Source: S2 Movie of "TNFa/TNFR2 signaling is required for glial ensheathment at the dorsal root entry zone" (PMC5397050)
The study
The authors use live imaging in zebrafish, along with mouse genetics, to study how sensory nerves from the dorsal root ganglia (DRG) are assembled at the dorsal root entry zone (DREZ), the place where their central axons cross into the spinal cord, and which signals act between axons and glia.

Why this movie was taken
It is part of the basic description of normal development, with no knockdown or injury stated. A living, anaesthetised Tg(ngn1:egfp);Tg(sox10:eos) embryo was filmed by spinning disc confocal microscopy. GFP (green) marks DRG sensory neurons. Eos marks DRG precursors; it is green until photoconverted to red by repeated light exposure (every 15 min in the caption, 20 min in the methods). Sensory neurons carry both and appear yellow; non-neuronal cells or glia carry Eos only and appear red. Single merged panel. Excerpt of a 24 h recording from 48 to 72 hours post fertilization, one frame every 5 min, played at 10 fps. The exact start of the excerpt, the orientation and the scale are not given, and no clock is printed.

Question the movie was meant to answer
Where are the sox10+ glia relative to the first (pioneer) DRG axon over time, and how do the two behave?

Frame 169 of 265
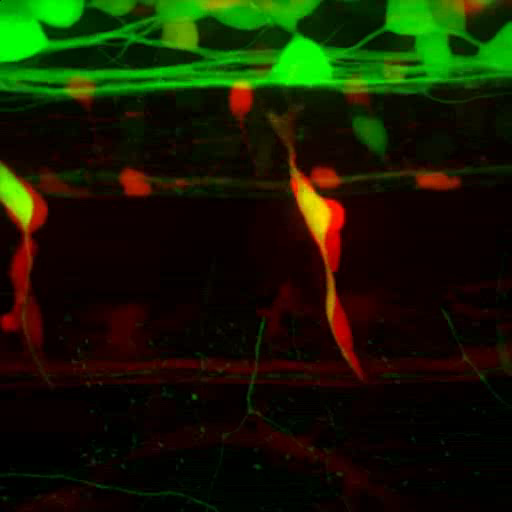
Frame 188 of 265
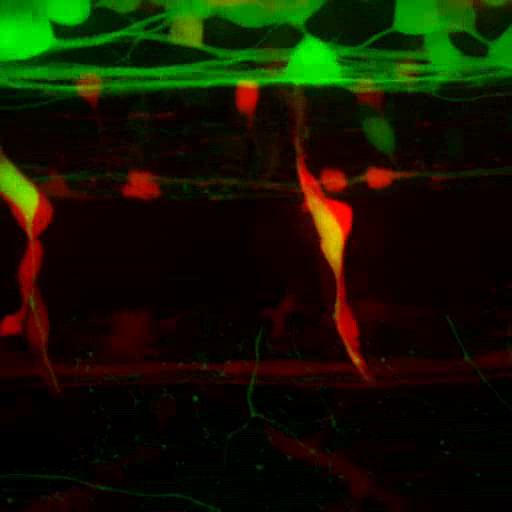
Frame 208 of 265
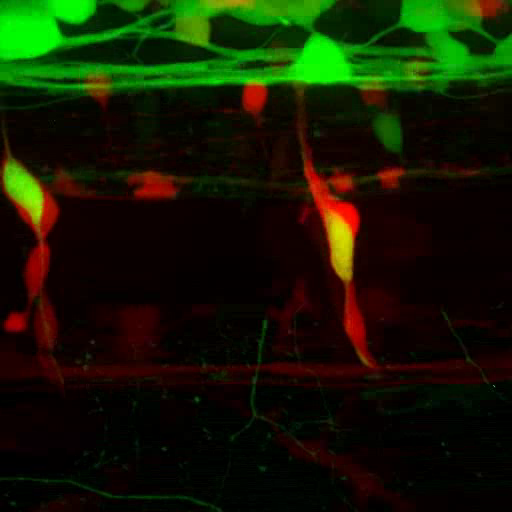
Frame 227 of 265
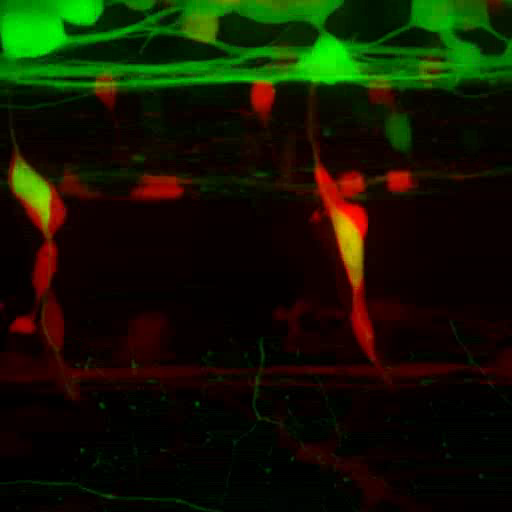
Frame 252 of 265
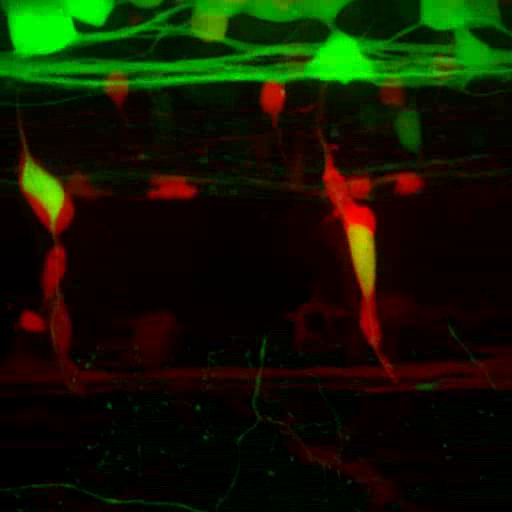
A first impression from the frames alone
Neuron and glial candidate swap positions: the soma retreats from the cord while its central axon stays attached, and the sox10+ cell becomes its dorsal cap. Seen: at frames 166-174 the Eos-weighted cell sits on the ventral flank of the soma, and the soma nearly touches the cord edge. By 188-204 that cell forms a shoulder at the dorsal side, and by 252-265 it caps the soma with a flat border while the soma lies well below the cord. The central axon keeps its contact with the tract throughout. The neighbouring ganglion's soma stays at the cord edge although its axon also reaches the tract, so the retreat is not general drift. Inference: this local rearrangement could lengthen the proximal axon after target contact by towing and place glia at the root. The background asks about glia relative to the axon and does not mention a moving soma.

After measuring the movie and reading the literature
Sensory neuron body slides past its glial neighbour
In one of five fish sensory ganglia examined, the nerve cell body slid about 48 pixels away from the spinal cord, around the time its axon reached the cord, past a glia-like cell that stayed nearly in place and so ended up on the cord side.

Young sensory neurons outside the zebrafish spinal cord send a first axon up into the cord, accompanied by sox10+ cells thought to be glia or their precursors. The first reader saw a cell body and one of these cells change places. The event is real, but it happened in one ganglion of five examined, and 'swap' needs correcting.

Three tests are missing: depth, separate labels for each cell, and ablation or axon cutting. None can be done on these projections. The repeat test was done and went mostly against a general rule. In the main movie the neighbouring ganglion's soma stayed put, though its stage is unknown. In S3 the upper of two neurons moved about 8 px net of the cord edge, slowly and long after entry, while the lower one moved slightly the other way. In S1 neither soma moved comparably.

In the one clear case, the soma sat still until about frame 170. Its centre then moved from y 210 to 243 by frame 197, stepped back briefly, and reached 258 by frame 262. Both its ends moved, and its area changed little. A cord interneuron held its height. The lateral line moved about 10 px the same way, so the local slide may be nearer 39 px than 48.

The glial candidate's shoulder stayed at nearly the same height while the neuron passed it. Its ventral tail withdrew over the same two hours or so. Red processes already lay on the root by frames 151-160, so the slide did not by itself bring glia there. Onset overlaps the growth cone's final approach, so it was not clearly after contact.

My preferred reading is that the soma translocates within a sleeve of ensheathing cells that is remodelling around it. Translocation in projection is seen; cause, order and any pulling force are untested. Tilt in depth may contribute.

The source passages and figures I opened, including Fig 2 of this experiment, follow growth cones and glia and do not mention or plot soma movement. The nearest paper, from the source's first author's later group, shows ensheathing cells remodelling as the axon starts, somas shifting after glial ablation, and some movement of unablated somas. A 2019 study times the axon before glia at the entry zone. What remains new is one unperturbed example of a soma passing a nearly stationary glial candidate. Three-dimensional tracking across many ganglia, aligned to entry, would show whether it is common.

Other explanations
1. Ganglion rotation or tilt in depth (15-20%). FOR: one projection, no z data; the ganglion axis becomes more upright. AGAINST: both soma ends moved 44-58 px, area steady, shoulder did not move with it. A partial contribution is not excluded.
2. A different sox10+ cell forms the cap (about 5% for the shoulder). AGAINST: shoulder continuously visible. For the red at the root itself this stays open, since sox10+ cells lie on the ventral tract close by.
3. Drift, growth or focus (under 3% as the whole cause). It may account for up to about 10 of the 48 px (lateral line). AGAINST: interneuron and neighbour soma did not follow.
4. GFP lost from one cell and gained by another (under 3%). AGAINST: smooth travel of one bright body.
5. Pull from the peripheral process. FOR: the soma moves along it, toward a GFP-rich swelling. No force measurement; not separable from the main explanation.
6. Effect of repeated 450 nm exposure or mounting. Not excluded; no unexposed control with this label. Being seen in 1 of 2 ganglia of the same field argues weakly against a general effect.

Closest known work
PMC6098834 (nearest; opened, passages; Nichols, Green, Smith 2018): same stage and reporters, 5 min photoconversion. Ensheathing cells remodel as the axon starts, form 'glial horns', tile the soma and are proposed to contribute to its shape and position. Glial ablation displaces somas 8.48 um, ventrally or dorsally; somas in unablated DRG travelled 6.0 um on average. Same: soma shift linked to glial remodelling, and baseline movement of unperturbed somas. Left as new: one unperturbed soma passing a nearly stationary sox10+ cell around axon arrival. No scale in our movie, so distances cannot be compared.
PMC6362287 (opened, passages; Nichols & Smith 2019): pioneer axon contacts the DREZ about 146 min before glia; soma-DREZ distance 18 um. Same tissue and timing; no soma translocation in the passages found.
PMC5397050 (source, opened in passages): glial ensheathment after entry.
PMC6996490 (root regeneration) and PMC3438120 (late neuron addition): abstract openings only.
Six queries returned no report of this exact event; the search covers titles and abstracts only.

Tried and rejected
Automatic ventral-tract detection near the DRG failed in several frames (search window clipped the peak), so fixed landmarks and direct inspection were used. First neighbour-soma measure was clipped at y 195; redone. Growth-cone tip tracking failed from frame 170. Flank segmentation before about frame 130 merged with the lower red cell and was not used. In S3, whole-ganglion segmentation failed before about frame 109 and merged badly at frame 120; only frames 140-250 were used. No micron conversion: the movie has no scale. 'General response to DREZ entry' was rejected on the 1 of 5 count.

